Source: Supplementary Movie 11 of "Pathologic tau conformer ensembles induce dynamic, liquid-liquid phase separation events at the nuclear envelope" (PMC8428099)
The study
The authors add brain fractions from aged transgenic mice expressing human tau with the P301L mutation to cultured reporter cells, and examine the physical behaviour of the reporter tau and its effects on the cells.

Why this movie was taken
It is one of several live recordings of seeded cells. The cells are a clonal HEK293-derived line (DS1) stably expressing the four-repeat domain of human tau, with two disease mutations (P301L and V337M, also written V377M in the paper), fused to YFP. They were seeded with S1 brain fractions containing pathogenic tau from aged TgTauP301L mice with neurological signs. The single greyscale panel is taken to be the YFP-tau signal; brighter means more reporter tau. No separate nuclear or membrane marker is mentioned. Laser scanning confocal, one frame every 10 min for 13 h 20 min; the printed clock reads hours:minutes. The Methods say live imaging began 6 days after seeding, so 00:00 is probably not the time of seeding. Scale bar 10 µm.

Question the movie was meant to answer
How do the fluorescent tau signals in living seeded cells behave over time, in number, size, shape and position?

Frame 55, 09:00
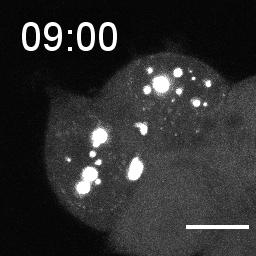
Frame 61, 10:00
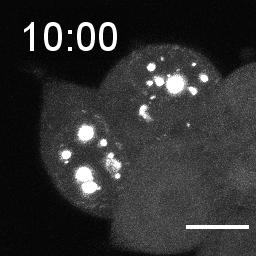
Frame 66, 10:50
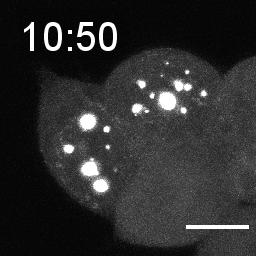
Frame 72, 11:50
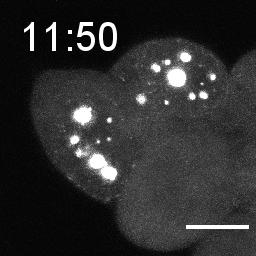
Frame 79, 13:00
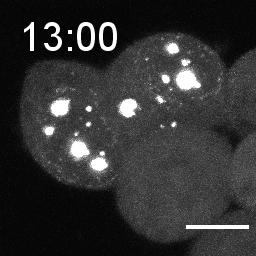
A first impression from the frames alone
Two separate cytoplasmic aggregates turn dim and granular in the same window while the round array inclusions stay bright. Seen: the angular body is bright and compact for almost ten hours, then becomes a granular patch at 10:00 and stays hazy or granular. The former rod, several µm away, is granular at 09:40-09:50, a bright hook at 10:00, granular at 10:10, a bright knob at 10:40-10:50, and then a dim granular spot until a bright notched body appears at 12:10. Large round inclusions nearby stay saturated. The notes explain each dimming separately as focal, but the near-coincidence and the sparing of the arrays are unexplained. Inference: both bodies may lie at a depth that leaves the plane together, or the cytoplasm may have passed through a phase of loosening or disaggregation that did not reach the arrays. Against full disassembly, the rod brightens again and the diffuse pool shows no clear rise.

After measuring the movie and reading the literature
Tau clumps probably dim by leaving focus
Two clumps of fluorescent tau that seem to loosen together do so on different schedules, and most probably just drift out of the thin imaged slice, although no recording of their depth exists to prove it.

No z-stack of this field is available, so the test that would settle the matter cannot be run. Depth movement below is inference.

In seeded reporter cells, two irregular tau bodies lie beside two arrays of round inclusions. Near ten hours, two of two bodies look dim and grainy while large round inclusions stay bright. The first reader asked whether the cytoplasm had briefly loosened its aggregates.

The dimming is real. The angular body keeps 131-193 saturated pixels from frame 17 to 60, then loses its compact image in one 10-minute step; the rod falls to 1-5 pixels at frames 59-60 and reaches 99 at frame 74. The grain exceeds photon noise. The coincidence is only an overlap: the rod shrinks in plane from about frame 33 while the angular body is steady, their changes are uncorrelated (rho -0.09), and only the rod recovers. A similar grainy patch exists in the first three hours.

Other movies supply partial controls. Movies 4 and 5 show one field 3 µm apart: 204 of 700 compact body-frames are nearly unsaturated in the other plane, and 161 of those 204 are haze. These come from about 13 longer tracks, not 161 independent bodies. In one cell, round nuclear inclusions stay sharp while its juxtanuclear body is hazy. In Movie 14, one body hazes and recovers beside bright neighbours, with the same texture as here (CV 0.15-0.22 against 0.15-0.21). Movie 13's spiky body never dims; Movie 6, the non-transgenic control, has no inclusions.

Against my reading: most body-frames, 496 of 700, stay at least partly saturated 3 µm away, 43 of 204 vanish outright, and known out-of-plane haze is smoother than these patches (median CV 0.13 and 0.09). The array rearrangement at frame 61 is not unique.

I still favour separate movement out of the section, at about 85%. A whole-field focus jump is unlikely because arrays and diffuse signal hold steady. The angular body's patch lies first right, later far left, of its array with no sharp image between; I infer passage above or below the nucleus. Rod reshaping may contribute.

The source paper prints the explanation: Fig. 2d shows inclusions hazing with depth, and the text warns about focal plane. Fig. 2e plots only four round inclusions; by eye its 03:00 panel repeats 06:00 and its 12:00 panel resembles 13:20. Known VCP-dependent clearance is far slower. Reversible loosening keeps about 5%.

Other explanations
1) Whole-field focus jump: about 2%. Large array inclusions and diffuse levels hold steady at 59-62.
2) Reversible loosening or disaggregation: about 6%. FOR: texture exceeds photon noise and exceeds the median out-of-plane haze of Movies 4/5; VCP-dependent clearance of TauRD inclusions is real. AGAINST: different onsets and recoveries, a one-interval change, full rod recovery, no diffuse rise (weak test: saturation and thin sectioning), and about 12 h reported clearance half-time. Hsp70 or p97/VCP inhibition was not tested in this study as far as the text search shows.
3) Rod reshaping, shedding or fusion: about 15% as a contributor, compatible with the main explanation. The slow in-plane loss at frames 33-58 and the larger body at 74-81 allow it.
4) Photon noise, bleaching or display scaling alone: excluded by texture, recovery and stable background.

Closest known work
Nearest: PMC8428099 (opened; source). Fig. 2d and Fig. 1b show inclusions hazy or sharp by plane, and the text gives the focal-plane caveat. Difference: it is not applied to these two cytoplasmic-looking bodies. Nothing biological is left as new; what remains is a reading caution for this movie.
PMC9894937 (opened, passages): VCP, with Hsp70 and proteasome, clears TauRD-YFP inclusions; half-time about 12 h after synthesis shut-off. Differs: slow population clearance, not 10-min reversible change.
PMC12934672 (opened, passages; preprint): cytoplasmic, then perinuclear, then nuclear tau aggregates in time-lapse; no loosening in the passages read.
PMC7882582 (opened, passages): tau inclusion half-life about 1 week in brain slices.
PMC7363153, PMC11707990, PMC12059050: not opened; abstracts only, leads.

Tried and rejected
Whole-frame focus shift: arrays and diffuse levels stable. Photon noise as source of grain: rejected. Raw variance/mean comparison with Movies 4/5 (6.6 against 3.3-6.4): withdrawn as a match because diffuse noise differs between movies; after correction the depth control is less textured than these bodies, while Movie 14's haze matches. Unique array rearrangement at 60->61: not established; left 40% and right 57% unmatched are equalled or exceeded elsewhere, and the correlations (0.71, 0.52) are not the lowest. Diffuse rise as a test of dissolution: none seen, but weak.

